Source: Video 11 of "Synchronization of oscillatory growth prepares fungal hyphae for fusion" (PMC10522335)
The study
The authors film fluorescently tagged proteins and a calcium sensor in living hyphae of the nematode-trapping fungus Arthrobotrys flagrans, alone or near another hypha, and combine this with a mathematical model, to learn how hyphae grow and signal before cell fusion.

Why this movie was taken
It images growth machinery and calcium together in hyphae filmed for a fusion event. The strain carries GFP-ChsB (green), a tagged chitin synthase used as a marker of cargo transport for polarized growth, and R-GECO (magenta), a genetically encoded sensor that is brighter when intracellular calcium rises. Otherwise untreated; standard medium is low-nutrient agar with 1 µM CaCl2. Confocal microscopy, 63× objective. Three stacked panels show the same field: GFP-ChsB on top, R-GECO in the middle, merge at the bottom. A text title card accompanies the opening view. The printed clock runs from 00:00 to 29:13, apparently min:s; the frame interval is not stated. Scale bar 1 µm.

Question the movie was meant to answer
Where and when do the ChsB and calcium signals change in the two hyphae, and how, if at all, do these changes relate to each other within and between hyphae?

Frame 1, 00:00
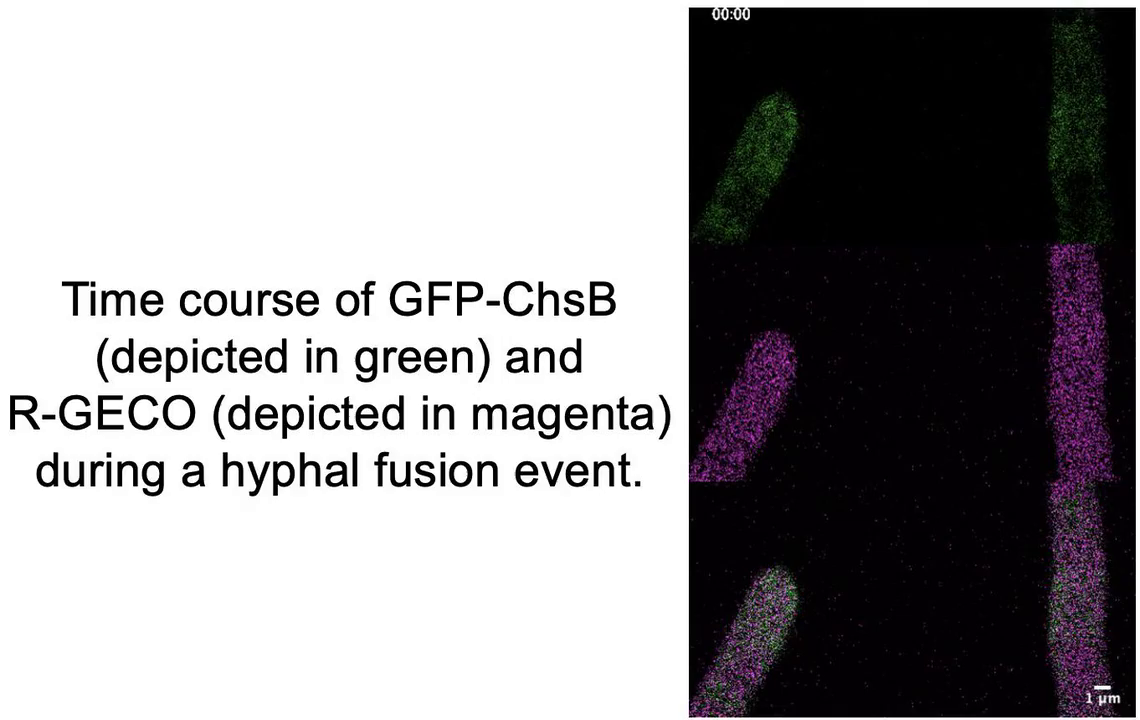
Two living hyphae of *Arthrobotrys flagrans* share the field: one ends in a rounded tip, and the other crosses as a side wall with no tip in view, roughly 15 µm away across open agar. A hypha normally extends at its apex, where motors and the cytoskeleton deliver secretory vesicles carrying wall-building enzymes such as the chitin synthase ChsB. In other filamentous fungi, pulses of calcium entering near the tip help time actin remodelling and vesicle fusion, so growth can proceed in steps. Before fusion, hyphae of related species also exchange diffusible signals and alternate between sending and receiving. Imaging GFP-ChsB with R-GECO tests whether cargo arrival and calcium rise together, in sequence or independently, and whether one hypha's rhythm is tied to the other's.

At the start, neither hypha shows a focused growth site. ChsB is spread through the cytoplasm of both, with at most a slight enrichment toward the free tip and no compact apical spot, while the facing wall of the crossing hypha has no ChsB patch. R-GECO is fairly even along both cells, which gives a baseline without a local calcium rise. The free tip may be between delivery pulses, but one noisy frame cannot show whether it is growing or paused.

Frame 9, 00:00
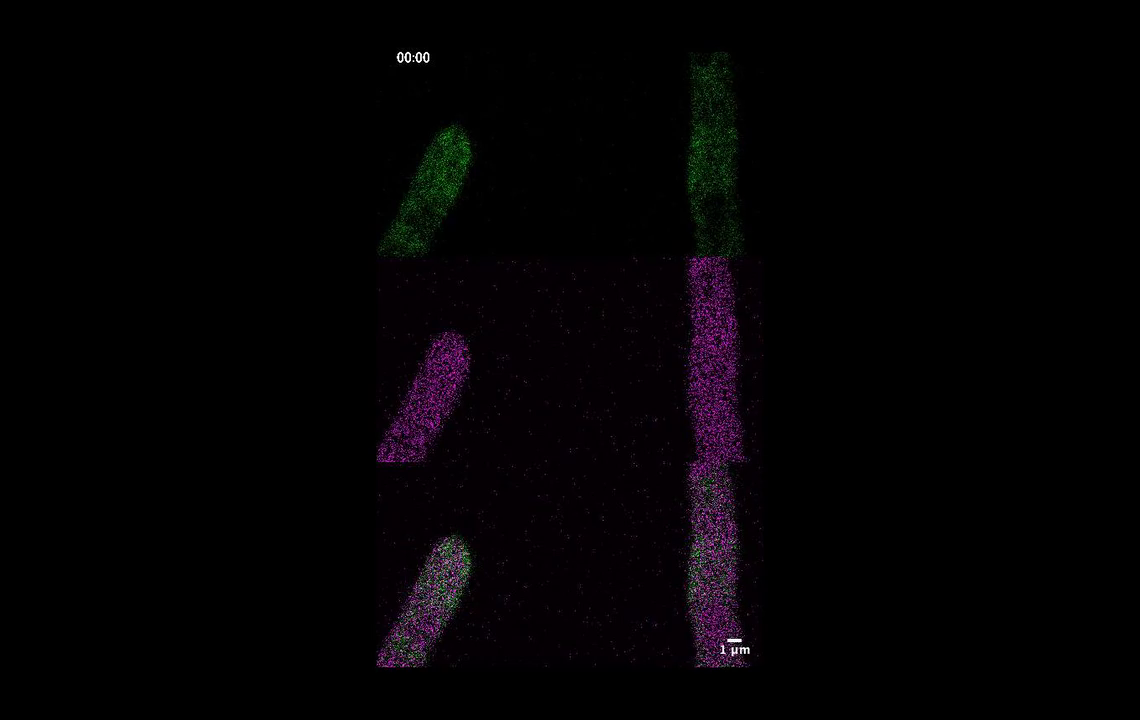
Neither hypha has changed: the clock still reads 00:00, and only the picture's layout differs, so this is the same baseline and says nothing yet about growth or signalling rhythm.

The cleaner view does refine where the growth machinery sits. In the crossing hypha, ChsB is somewhat stronger in the stretch roughly level with the free tip, including along the facing side, and weaker further down, around a darker interior area that may be an organelle excluding the cargo, such as a vacuole or nucleus. R-GECO shows no matching local rise in that stretch. The earlier note's "no ChsB patch" still holds for a compact spot, but the distribution is less even than it implied. This broad enrichment could be an early bias of cargo toward the neighbour, or simply uneven cytoplasm in the focal plane; only persistence or sharpening at the wall would favour the first.

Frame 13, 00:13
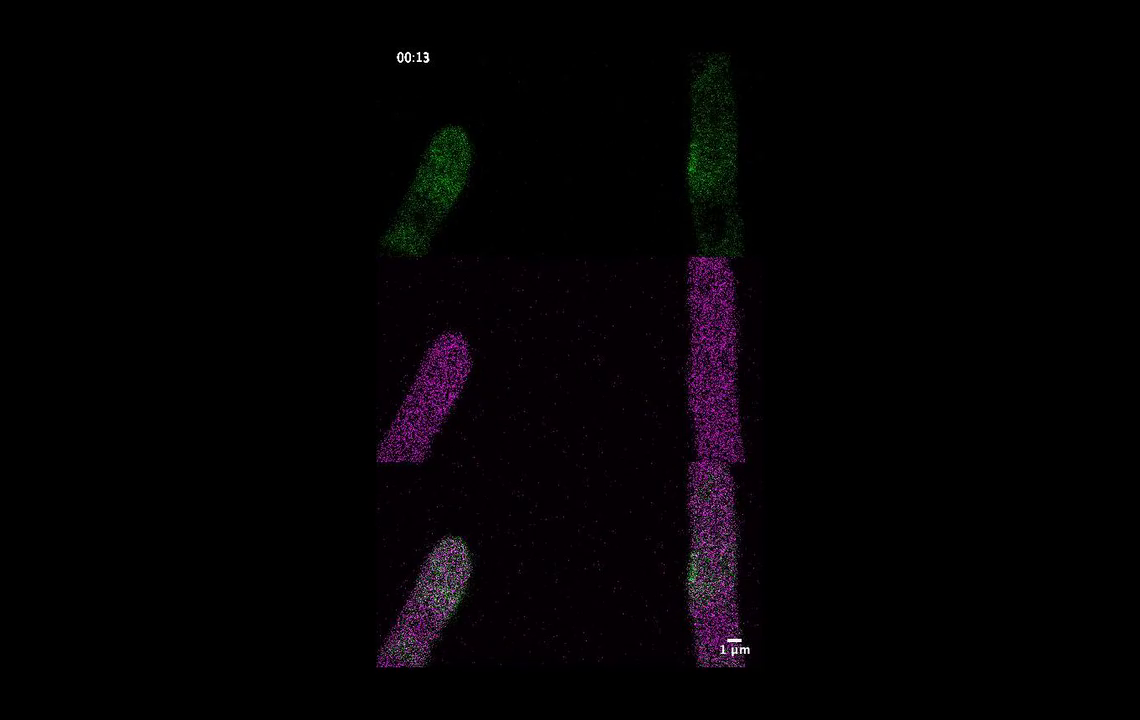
The crossing hypha is now gathering ChsB at one site on its side wall, the side facing the free tip and roughly level with it. The broad enrichment noted earlier is slightly stronger along this wall by 00:06 and has condensed by 00:13 into a compact cortical patch about 1–2 µm long. This favours directed cargo over uneven cytoplasm. Probably ChsB-carrying vesicles are being captured at a newly polarized stretch of cortex, which could prepare a side branch toward the neighbour; the wall has not bulged yet.

Calcium rises with the cargo: R-GECO brightens by about 15% along the whole crossing hypha between 00:00 and 00:06–00:13, with no extra brightness beside the patch. ChsB therefore gathers locally while calcium changes cell-wide, within the same 7 s frame or two. The free hypha also brightens briefly at 00:13, so this first calcium rise is not yet clearly private to one cell.

The free hypha has not advanced. Its ChsB remains diffuse across the apical few micrometres and thins behind them, with no focused spot at the apex. The two hyphae therefore differ in cargo focusing now, but a single patch cannot establish alternation.

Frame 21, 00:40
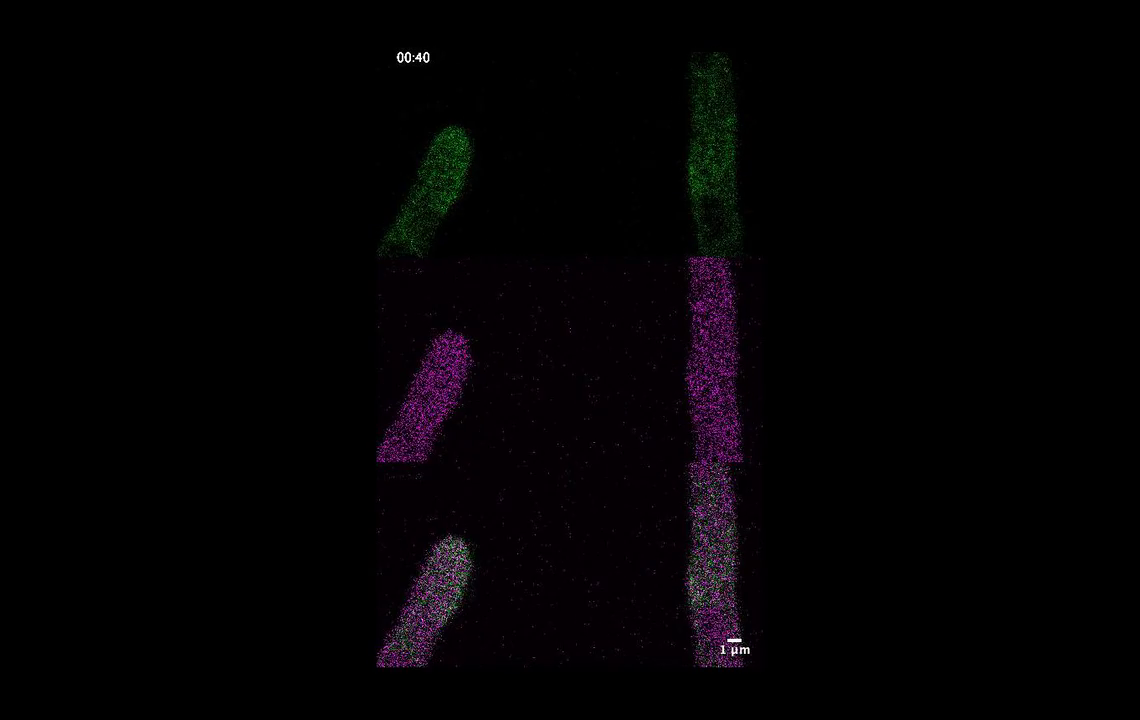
The crossing hypha's cargo focus proves transient: ChsB tightens into its brightest cortical spot at 00:20, loosens by 00:27 and has dispersed by 00:33, leaving only a faint, broad enrichment near the same wall at 00:40. Gathering and dispersal thus take about 20–30 s, which is far too fast for synthesis and breakdown of the enzyme. More likely, a cluster of ChsB vesicles reached the cortex and then fused, with the protein spreading or being recycled, or drifted away or out of focus. The wall has not visibly bulged, so this pulse built no branch we can see. Whether it marks a standing polarity site depends on ChsB returning there.

R-GECO falls back along the whole crossing hypha as the spot disperses, from its 00:13 high to slightly below the starting level by 00:40, still without a local focus. The free hypha's R-GECO dips only briefly and is edging up again by 00:40, so bleaching cannot explain the fall: a cell-wide calcium pulse probably accompanied the cargo pulse.

In the free hypha, ChsB looks marginally stronger at the apex around 00:33 as the neighbour's spot fades, but this is close to noise and the tip has not advanced, so alternation remains unproven.

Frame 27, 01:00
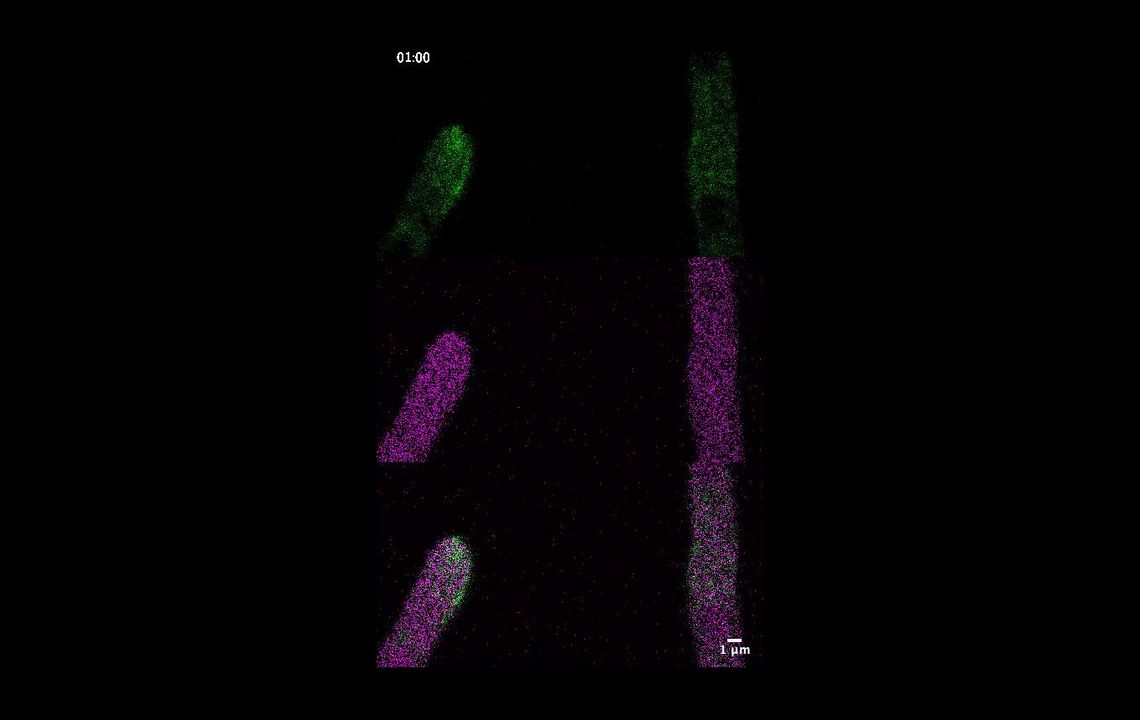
The free hypha now takes its turn at gathering cargo: its ChsB, still diffuse at 00:47, concentrates by 00:54 in a cortical patch about 3–4 µm behind the apex, on the flank facing the neighbour. By 01:00 the signal runs along that flank to the apex, where a second focus appears. Such a shift within seconds points to moving or newly captured vesicles rather than new protein. The side bias suggests that polarity is turning toward the neighbour, but the tip has neither bent nor advanced.

The crossing hypha stays diffuse, so the two cells have focused cargo out of phase, the free hypha gathering it roughly 35–40 s after the neighbour's peak. This fits alternating signalling better than before, although one pulse from each cell could still coincide by chance.

R-GECO rises by about a quarter throughout the free hypha between 00:40 and 01:00, without a focus at the ChsB patch, while the crossing hypha stays low. A cell-wide calcium rise therefore accompanies cargo gathering in this cell alone. It is already under way at 00:47, before the patch is visible, so ChsB does not clearly lead here.

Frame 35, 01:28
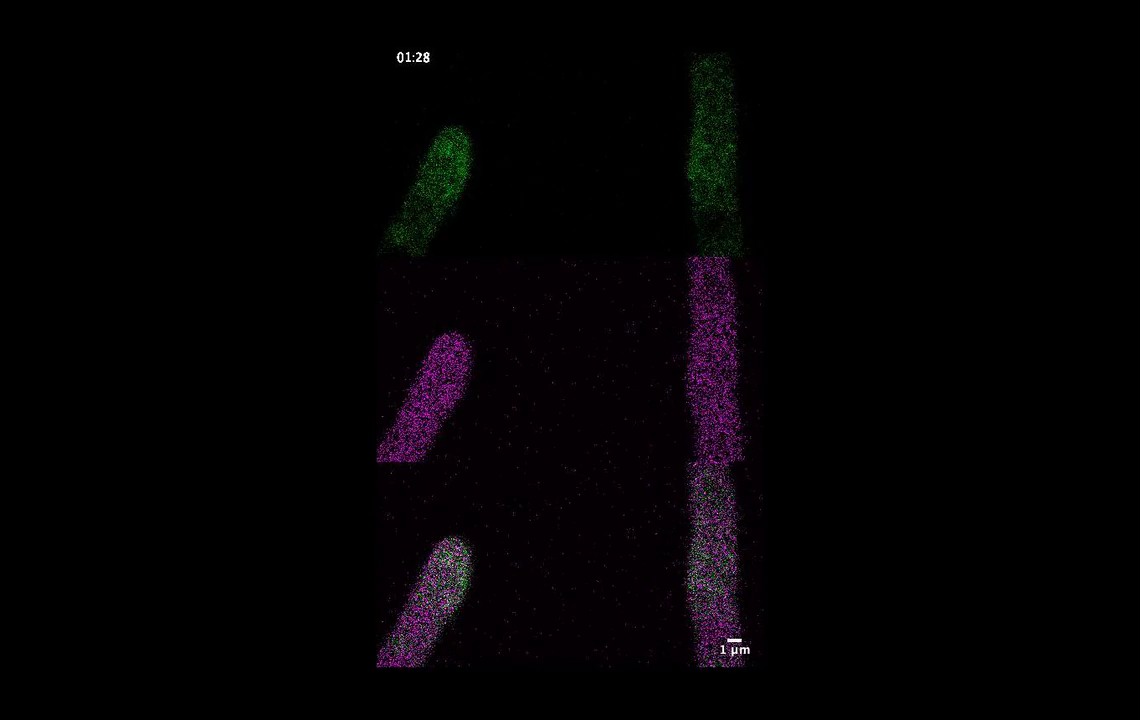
The free hypha completes its pulse of cargo gathering and lets go: ChsB tightens into its brightest spot on the flank facing the neighbour at 01:07, while the apical focus fades. It spreads along that flank by 01:14 and is mostly diffuse in the apical region by 01:28. From 00:54, this lasts about 30 s, similar to the neighbour's pulse, so both cells probably use the same cycle of vesicle capture followed by release or recycling. The peak at 01:07 follows the neighbour's by about 45–50 s. The tip has not visibly advanced or bent.

R-GECO in the free hypha stays bright through 01:07, then declines as ChsB disperses. The crossing hypha, imaged in the same frames, stays low and nearly flat, so bleaching or a field-wide change is unlikely and the calcium pulse belongs to this cell. Calcium and cargo rise and fall together within about one 7 s frame, so their order remains unresolved.

The crossing hypha holds only a broad ChsB enrichment near its facing wall; a renewed spot there would strengthen the case for alternation.

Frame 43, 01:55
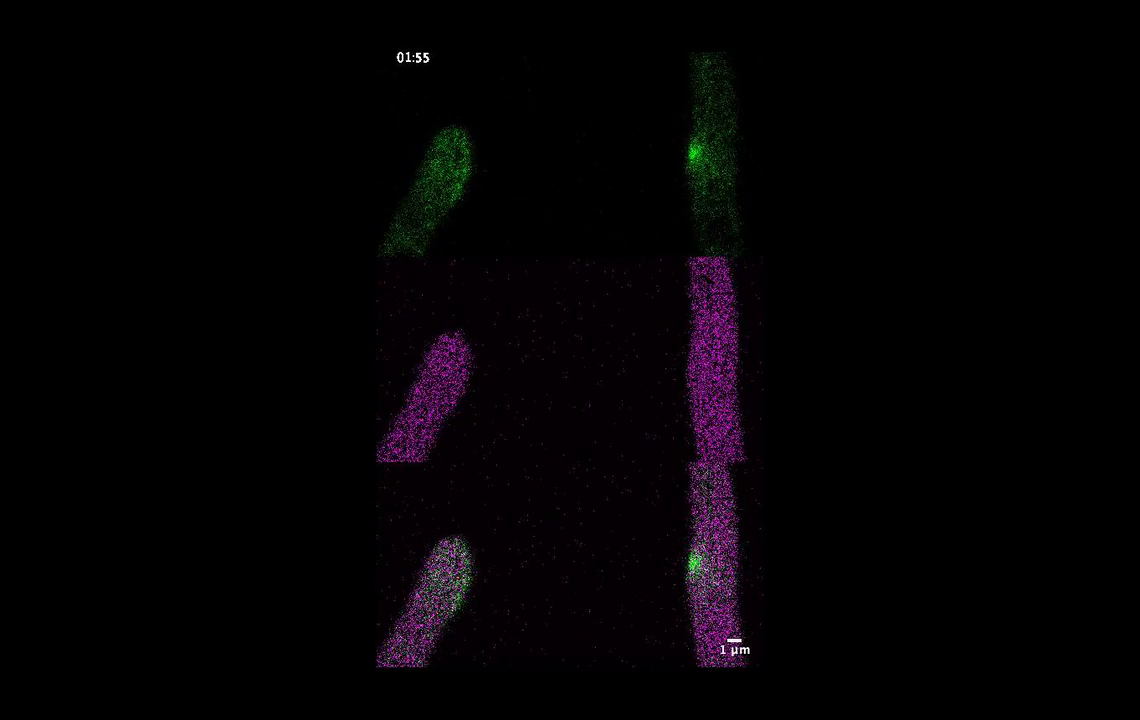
The crossing hypha sends ChsB back to the same stretch of side wall facing the free tip, so this cortex is a standing polarity site used in pulses. A faint wall enrichment at 01:34 becomes a small spot by 01:41, a short patch by 01:48, and a compact spot by 01:55, the brightest so far in this interval. Its first pulse peaked at 00:20, which puts the cycle near 95 s or slightly longer if the spot is still growing. The free hypha peaked at 01:07, about midway, and now stays mostly diffuse with only a weak flank bias. This return strengthens the case for alternation, though it shows timing rather than the signal coupling the cells.

R-GECO rises throughout the crossing hypha in step with the spot, from 01:41 to about a third above baseline at 01:55, but not in the free one, arguing against a general imaging change. Calcium therefore probably rises cell-wide as cargo gathers locally, with no delay that 7 s frames can resolve. The wall has not bulged.

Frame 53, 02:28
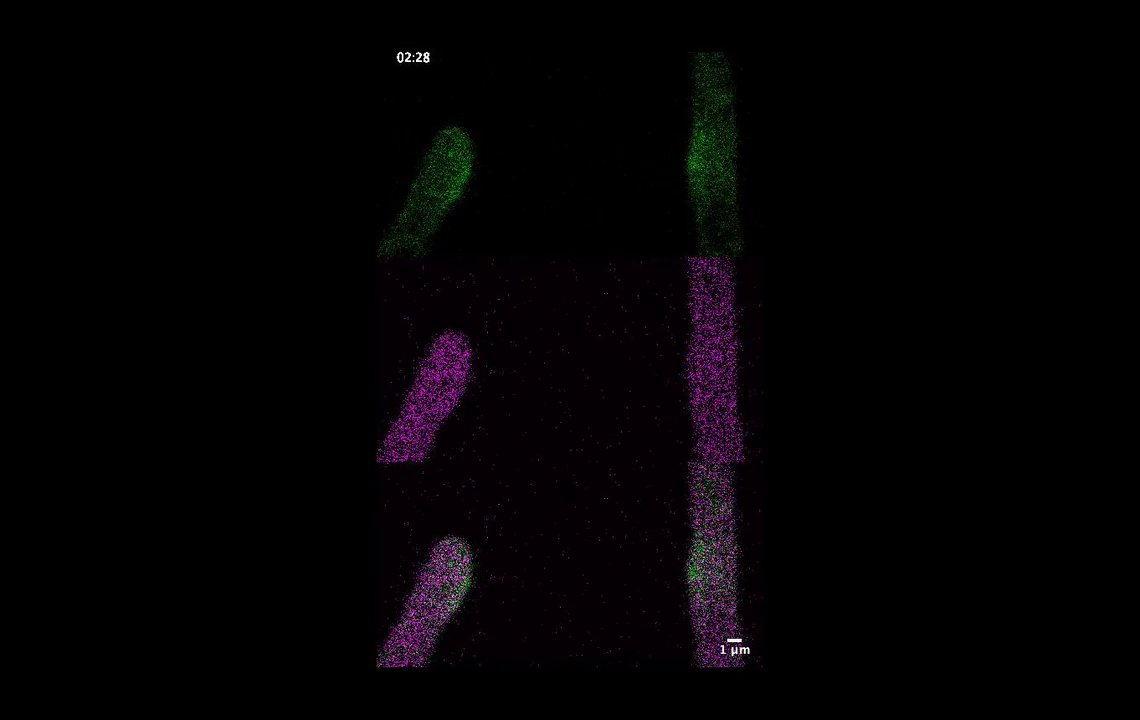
The crossing hypha ends its second pulse of cargo gathering, repeating the earlier capture-and-release cycle at the same cortex. Its ChsB spot peaks at about 01:55, broadens inward by 02:01, persists as a weaker wall patch through 02:15, and is mostly dispersed by 02:22–02:28. That keeps the peak spacing near 95 s, but this pulse, from about 01:41, lasts around 40 s, longer than the first. Spreading into nearby cytoplasm would fit unfused vesicles leaving the cortex or protein being recycled. Any secretion here has not yet bulged the wall.

R-GECO falls throughout the crossing hypha from its 01:55 high, apparently by 02:08 while some ChsB remains at the wall. Calcium may therefore decline before the cargo fully disperses, though the noise makes this order tentative. The free hypha's R-GECO does not dim alongside it and looks slightly brighter near the apex by 02:28, so bleaching or a field-wide drift is an unlikely cause.

The free hypha keeps only a modest ChsB bias along its facing flank. If the rhythm holds, its next focus should form around 02:40.

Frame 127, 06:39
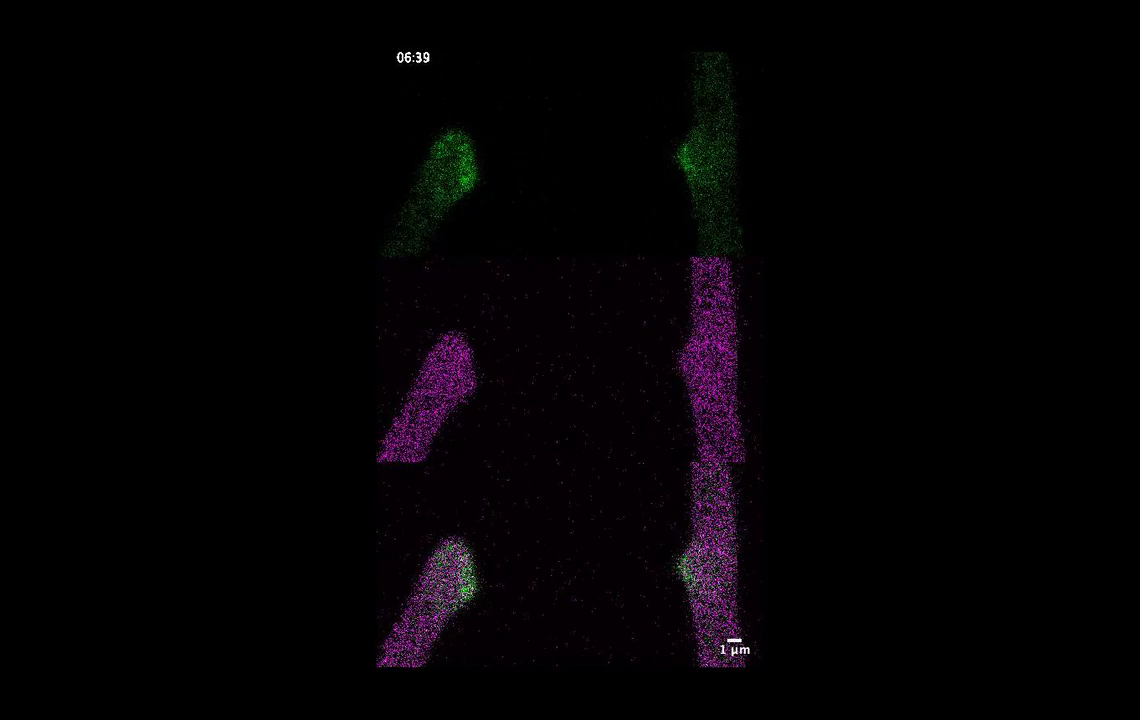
Both hyphae have now turned their pulsed cargo delivery into growth toward each other. The crossing hypha has a side-wall bulge of about 1 µm where ChsB kept gathering, probably an early fusion branch. The free hypha's facing flank has swollen into a shoulder while its original apex has not advanced, so its growth axis is being redirected. Repeated vesicle fusion at these sites would supply the new wall and membrane.

The alternation never lapses. The crossing hypha focuses ChsB near 03:36 and again at 05:11–05:31, loosening by 05:45; the free hypha's flank focuses it near 02:42, 04:23 and 06:05 and is spreading by 06:39, as ChsB faintly returns to the bulge. Each cell therefore repeats about every 100 s, with its partner following roughly half a cycle, 45–50 s, later.

R-GECO takes turns too: high throughout the crossing hypha at 05:11–05:18, then in the free one at 05:52–06:12. It starts rising together with ChsB but falls about one frame before ChsB disperses in each cell, strengthening the earlier tentative order at the end of a pulse and making bleaching an unlikely explanation.

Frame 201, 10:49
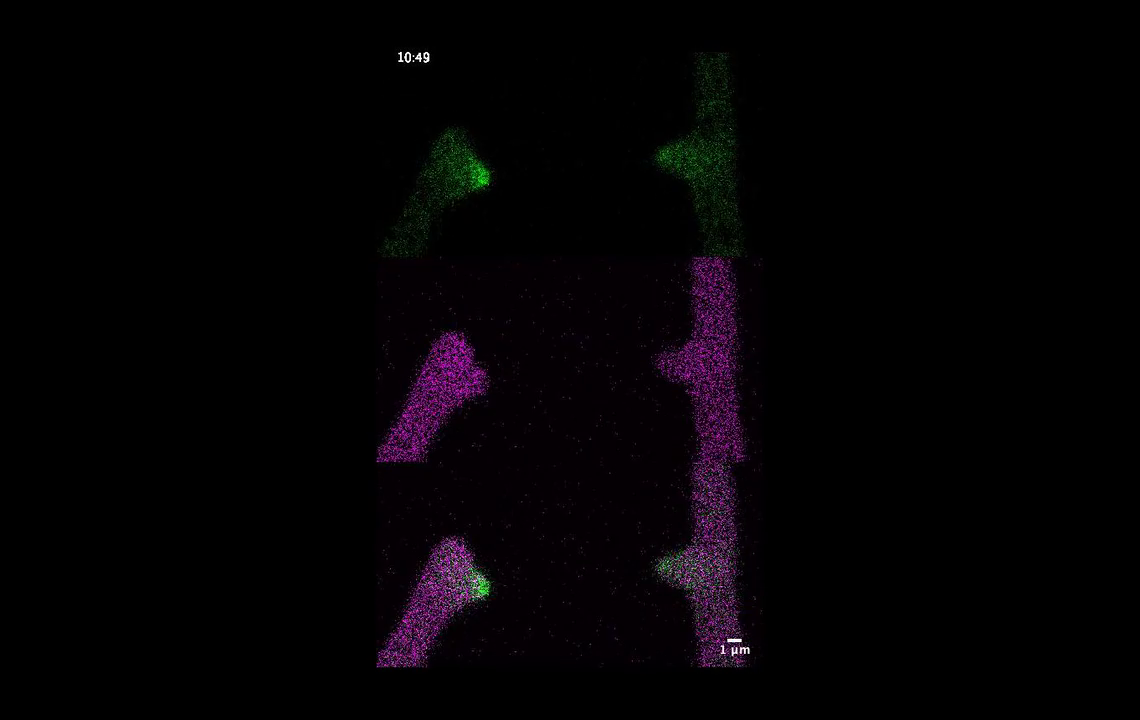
Both hyphae have turned their swellings into polarized outgrowths aimed at each other. The crossing hypha's bulge is now a tapered branch nearly 3 µm long. The free hypha's shoulder has become a short, pointed tip about 1 µm further out, while its original apex stays still and holds no ChsB focus. ChsB now gathers in a tighter spot at each new tip, so the polarity site has probably narrowed, concentrating wall building there. The gap has shrunk from about 15 to 12 µm.

The rhythm survives this growth. The free hypha's focus is strong at 09:21, loosens by about 10:00, then re-forms by 10:36 and sharpens by 10:49, giving a period near 90–95 s. The crossing hypha's branch tip fills in between, from about 10:02 to 10:36.

R-GECO follows suit cell-wide: high in the free hypha at 09:21–09:28, in the crossing one at 10:16, then rising again in the free one by 10:49. In the free hypha, ChsB refocuses at 10:36, about 13 s before calcium clearly rises; in the crossing one, the two start and end together within a frame. Cargo gathering therefore need not wait for calcium, but it does not consistently lead either. The alternation suggests coupling, but not which signal carries it.

